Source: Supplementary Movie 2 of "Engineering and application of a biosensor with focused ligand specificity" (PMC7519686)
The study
The authors work with LysG, a transcriptional regulator of the bacterium Corynebacterium glutamicum that detects the basic amino acids lysine, histidine and arginine. They alter its ligand-binding site and test how biosensors built from it respond to different amino acids in single living cells.

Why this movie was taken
It is one of a set comparing biosensors and supplements. The title card reads C. glutamicum ATCC 13032 ΔlysEG pSenHis: cells lacking their own lysE and lysG genes and carrying a plasmid with the LysG variant A219L, which controls the reporter EYFP. Phase contrast is grey; EYFP is yellow and reports sensor output. One panel: a microfluidic growth chamber, about 50 × 50 µm and 1 µm high, fed from side channels. Cells first grow in glucose medium; in supplemented runs this is switched to medium with 3 mM of a dipeptide. Which dipeptide, if any, was used here is not certain. Images were recorded every 10 min; the printed clock ends at 38.5 hours. Scale bar 10 µm.

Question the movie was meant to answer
How do cells grow, and does fluorescence change over time, when and in which cells?

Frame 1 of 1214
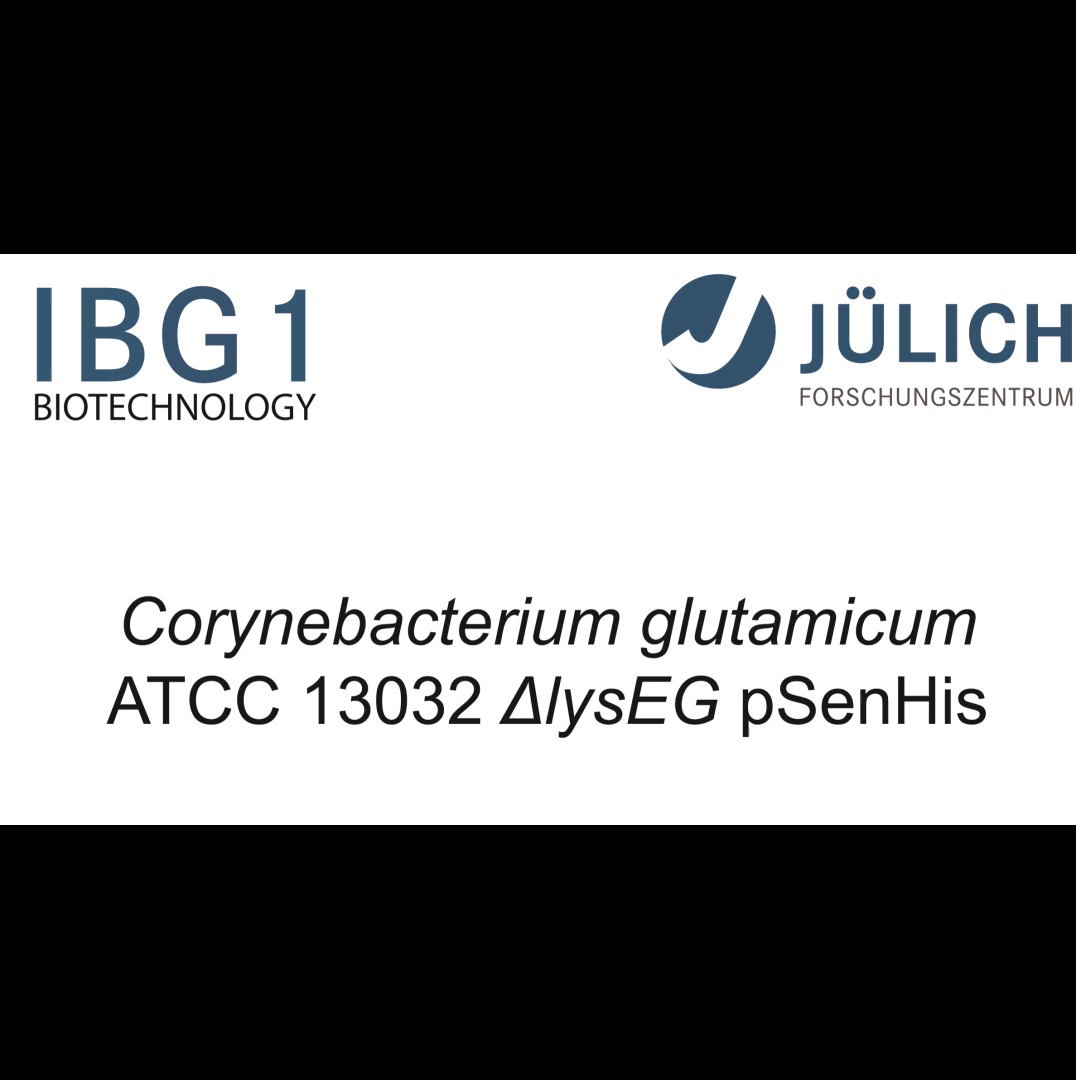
*Corynebacterium glutamicum* is a rod-shaped soil bacterium that, from other work, grows by adding wall at its poles and divides with a snapping motion that often leaves daughters in a V. In the wild type, LysG senses a build-up of basic amino acids inside the cell and switches on *lysE*, whose exporter expels lysine and arginine. The title card names a strain in which this circuit is rewired: ΔlysEG cells lack both the native sensor and the exporter, so wild-type LysG cannot interfere and LysE cannot drain lysine or arginine. Plasmid pSenHis instead supplies LysG A219L, which controls EYFP. The name suggests a sensor focused on histidine.

EYFP will therefore report each cell's recent sensor activity, with a lag for synthesis and maturation; because EYFP is usually stable, it should fade mainly by dilution as cells grow. If a dipeptide is fed, cells would probably import it and cleave it with peptidases, raising the free amino acid inside. The experiment asks whether, when and how uniformly the sensor responds in growing cells.

No cells appear yet, so the frame establishes the genotype only. Starting cell number, growth, baseline EYFP and the supplement, if any, remain unknown.

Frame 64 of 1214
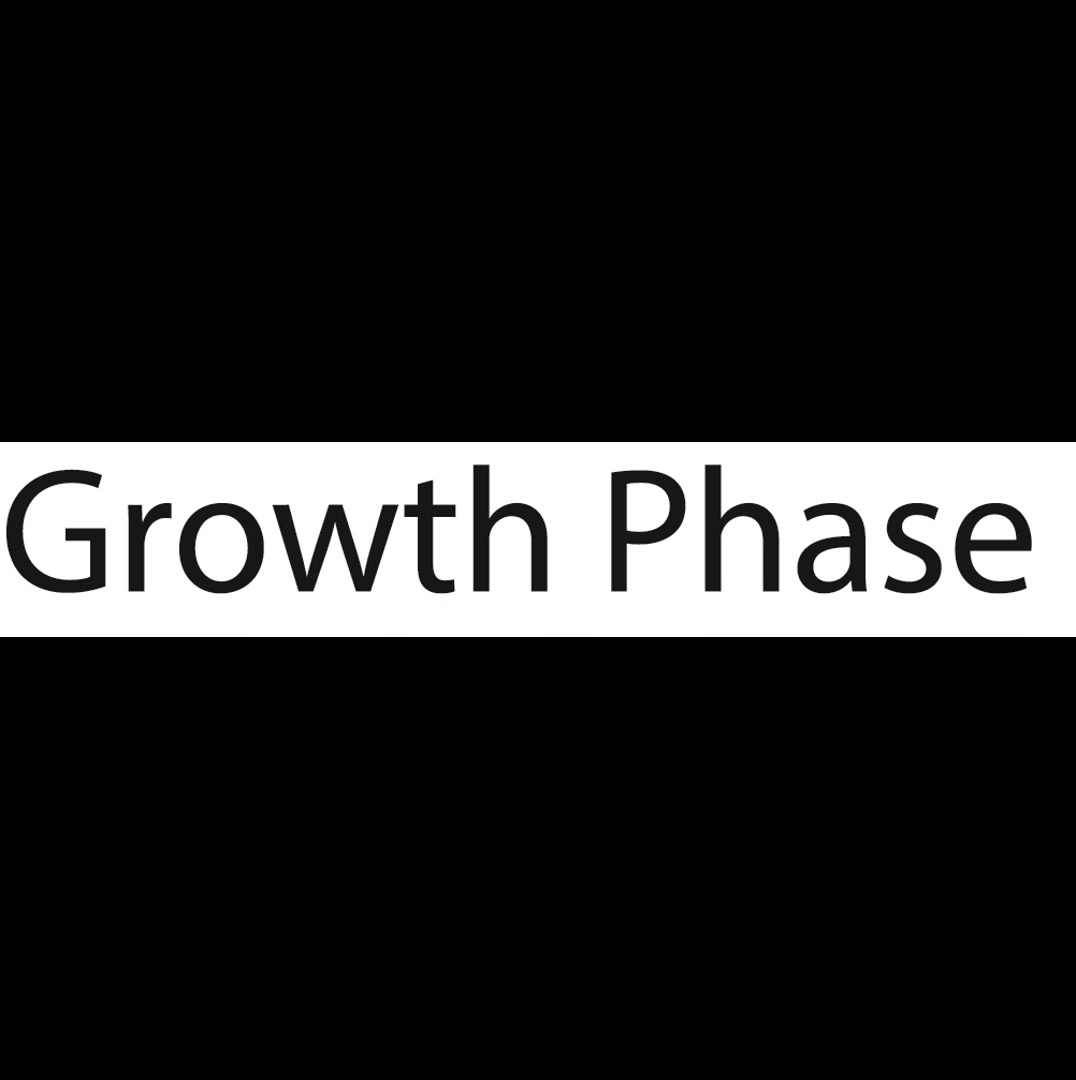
The bacteria are about to be shown in their growth phase, which this card announces; no cells are visible yet, so nothing about their behaviour can be read. From the background, this phase should be growth on glucose medium before any dipeptide is given. Cells must then make their own histidine, lysine and arginine, and feedback control of those pathways normally keeps the free pools small. LysG A219L should therefore find little ligand, and EYFP should probably stay low.

That makes the phase the internal control. Dim, steadily dividing cells would show that the sensor is quiet when pools are balanced; bright cells would suggest leaky expression, EYFP carried over from the preculture, or an unusually large amino acid pool. Naming a growth phase hints that a second phase follows, but does not show that a supplement was used.

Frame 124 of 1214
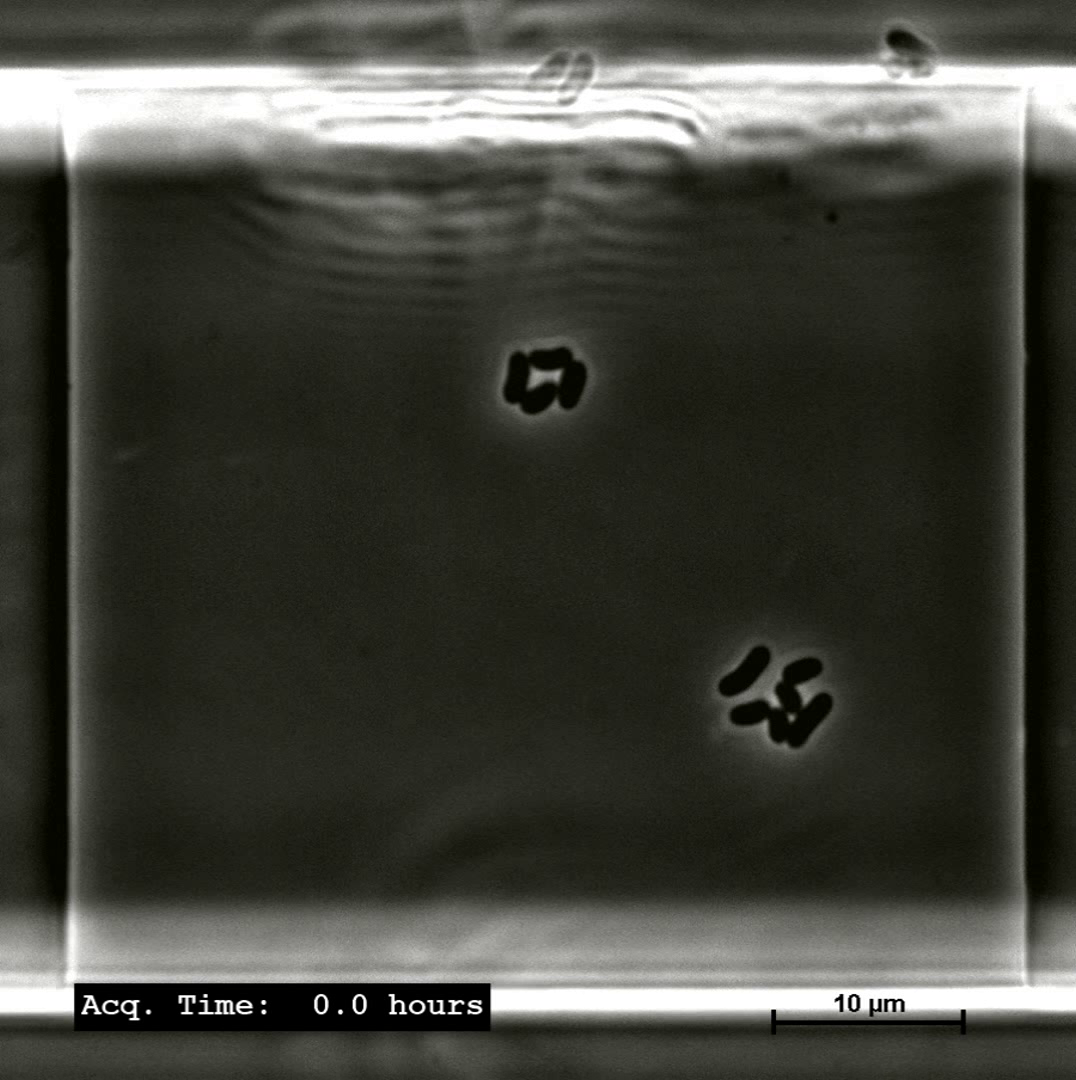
The sensor strain starts its run as two small groups of cells, and LysG A219L appears quiet in both: at 0.0 hours every rod is phase-dark, with no visible EYFP. This fits small free pools of histidine and the other basic amino acids, and argues against strong leaky expression or bright EYFP carried over from the preculture. A dim signal below the display range cannot be excluded.

One group holds about four cells joined in a ring, the other about six, some meeting at sharp angles. Such angles are expected from snapping division, so each group probably descends from one or a few founders whose daughters stayed attached, although clumping during loading could also bring cells together. The short, plump rods, roughly 2–3 µm long, look intact, but one time point cannot show that they are growing. A few more cells sit at the chamber's edge by a supply channel. With so much empty space, crowding should not yet limit growth or nutrient supply.

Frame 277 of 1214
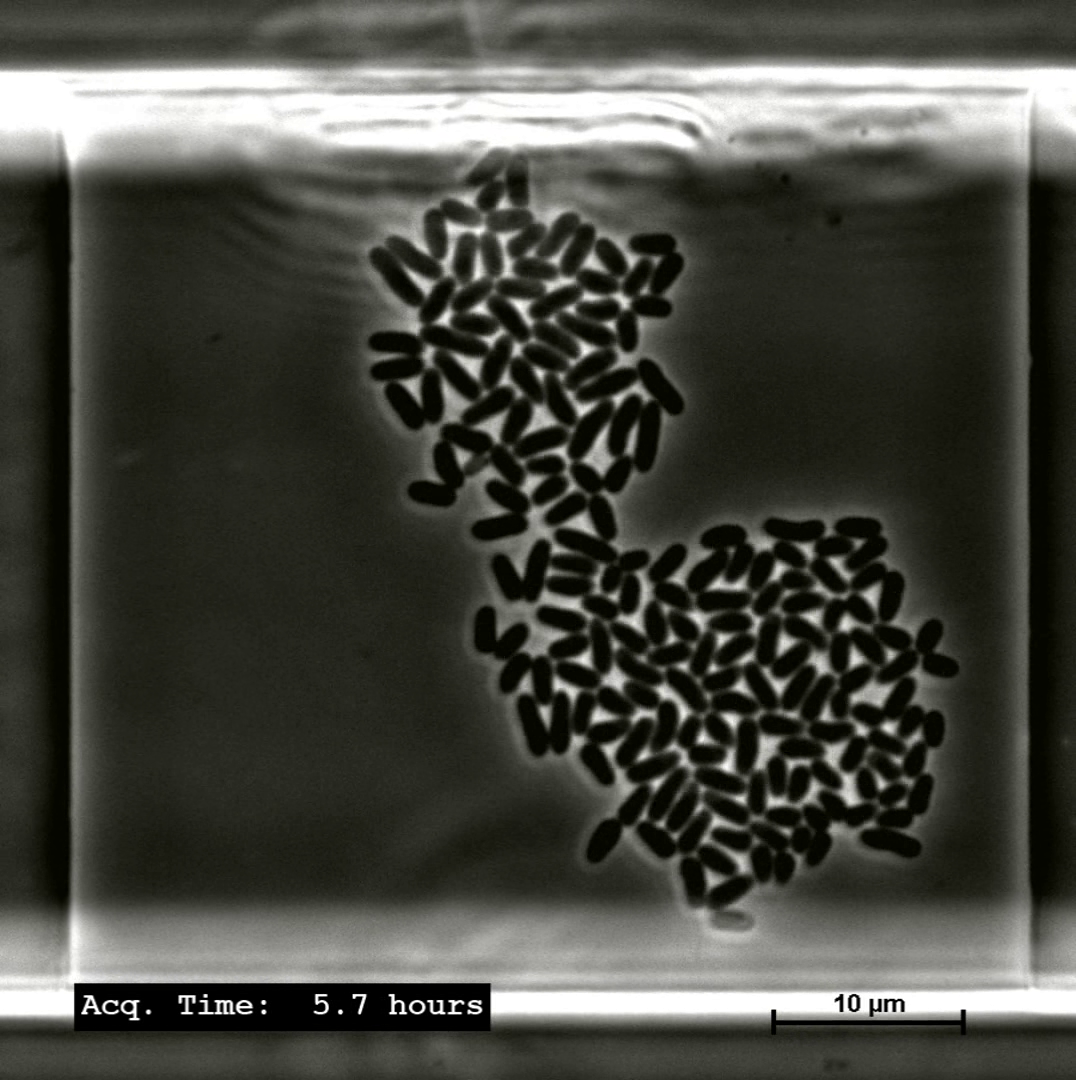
The sensor strain is growing exponentially while LysG A219L stays quiet. The two groups expand from about 10 cells to roughly 190, a little over four doublings in 5.7 hours, or one about every 1.3 hours. Growth starts with no obvious lag and stays steady in both colonies, so losing *lysE* and carrying the sensor plasmid do not visibly hinder these cells.

Daughters repeatedly end up in V-shaped pairs, clearest at the colony margins, which supports snapping division. The low ceiling keeps them in a monolayer, and growing cells push their neighbours outward until the colonies meet after 4.7 hours. Cells in the interior remain similar in size to those at the edge, so nutrients probably still reach them.

No cell shows visible EYFP. Four doublings would also dilute any undetected carryover about 16-fold, so the sensor probably sees little ligand: biosynthesis appears to match the demand of protein synthesis, without a large surplus of histidine.

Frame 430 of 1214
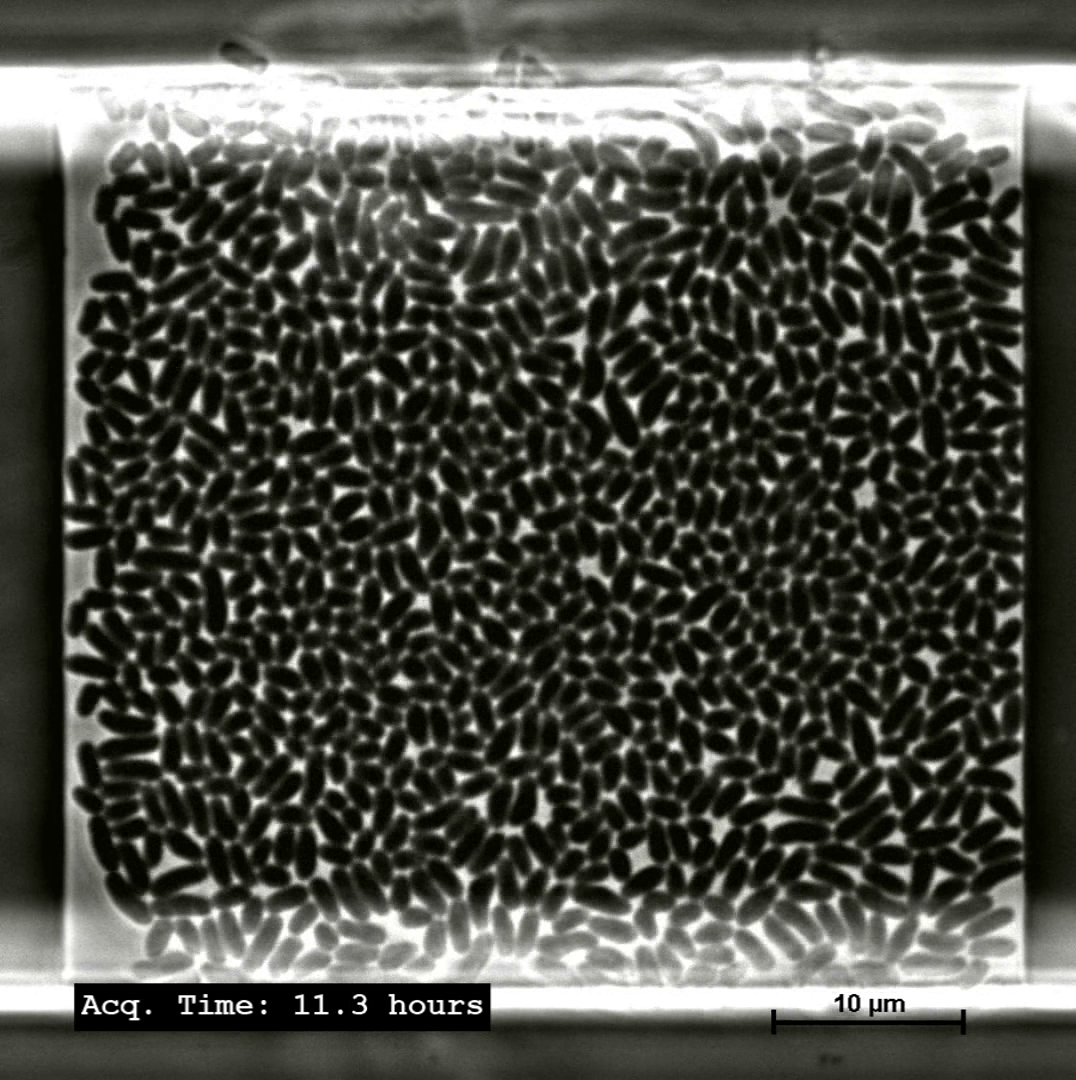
The population has outgrown its space, and the cells farthest from the supply channels are becoming smaller. The merged colonies spread across most of the chamber by about 8.3 hours and fill nearly all of it by 9.3; later expansion mainly closes the side margins, while some cells spill into the channel. Continued doubling every 1.3 hours would have given more than 3,500 cells, far more than the chamber holds, so growth has slowed, cells have been pushed out, or both.

From about 9.3 hours, rods in the middle become short and nearly oval, whereas many near the channels stay longer. This pattern suggests that outer cells consume glucose, oxygen or another nutrient first, so inner cells elongate less between divisions; tilting under pressure could also shorten their outlines. Paleness beside the channels is an edge effect, not lysis.

EYFP is still not visible, so neither crowding nor probable nutrient limitation has raised sensor ligand enough for a detectable response.

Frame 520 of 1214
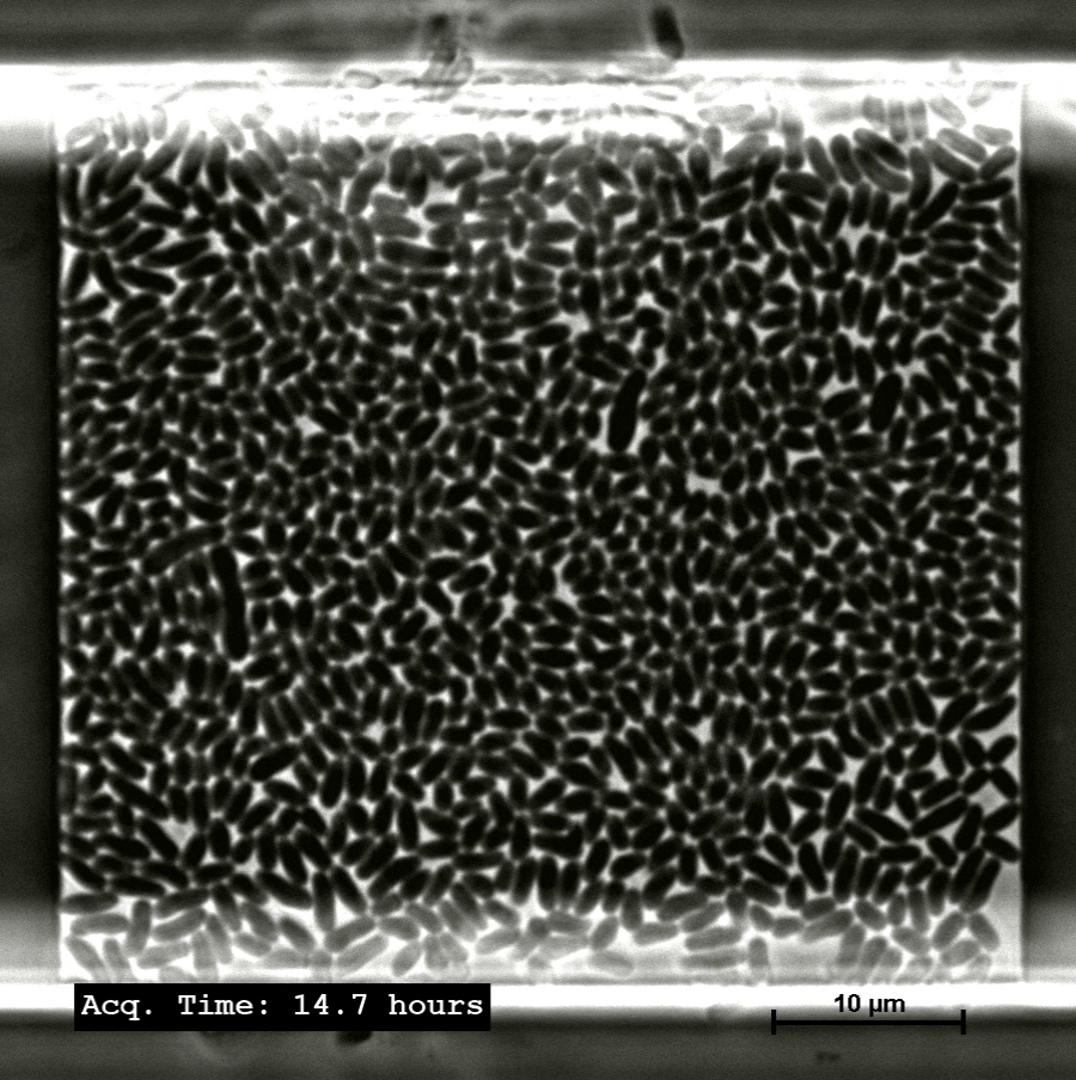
The population has filled its chamber and is now probably near a balance, with new cells replacing those lost to the channels. Cells close the last side gap by about 13 hours, and a gap beside one channel at 14.0 hours is largely refilled by 14.7, which fits continued growth and outward pushing.

Small, nearly oval cells persist across the middle, as expected if nutrient limitation is lasting. Growth there has not stopped: one interior rod, which stays almost in place, lengthens from roughly 3.5 to 5.7 µm over 3.4 hours without a visible division. At that rate its length would double in about five hours, far slower than the early colony, although one abnormal cell may not represent its neighbours. Its division is probably blocked or delayed, perhaps by DNA damage or a septation fault; a few other rods are also unusually long.

EYFP remains undetectable even in these long cells, so neither slow growth nor missed division has visibly activated LysG A219L.

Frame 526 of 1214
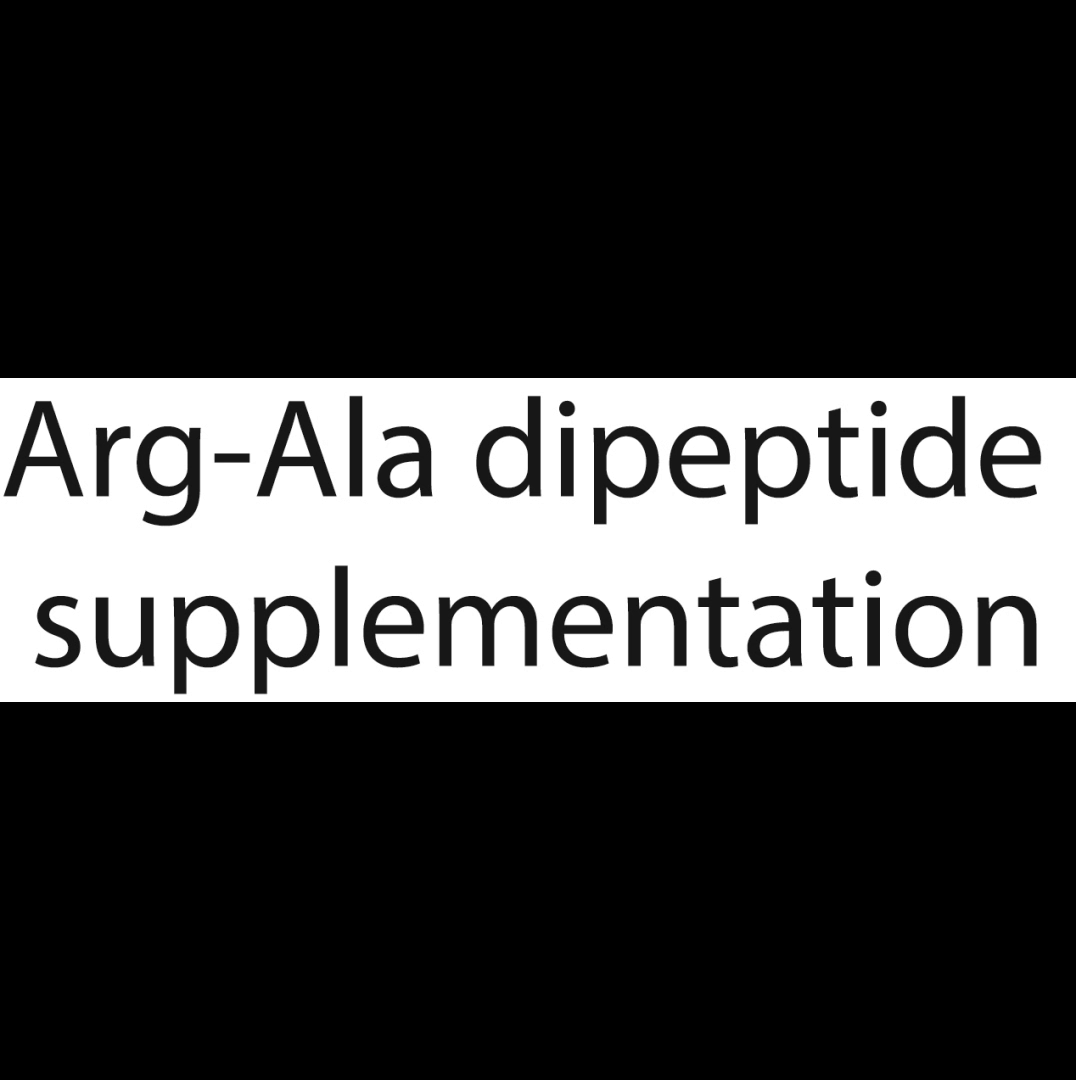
The cells are about to be challenged with arginine, which makes this a test of what LysG A219L can no longer sense as much as what it can. The card settles the open question of the supplement: the medium, last shown at 14.7 hours, is switched to one containing the dipeptide Arg-Ala. No cells are visible, so there is no response to read yet.

The cells will probably import Arg-Ala and split it with peptidases. Alanine can enter metabolism, but without LysE arginine has lost its main exporter, so it should build up. Wild-type LysG responds to arginine; if A219L really is focused on histidine, the cells should stay dark, whereas rising EYFP would show remaining arginine sensitivity. Cells beside the channels should meet the dipeptide first, so a response might start there. Continued darkness alone would not prove specificity, because poor uptake or cleavage would look the same; a wild-type LysG sensor given Arg-Ala is the needed control.

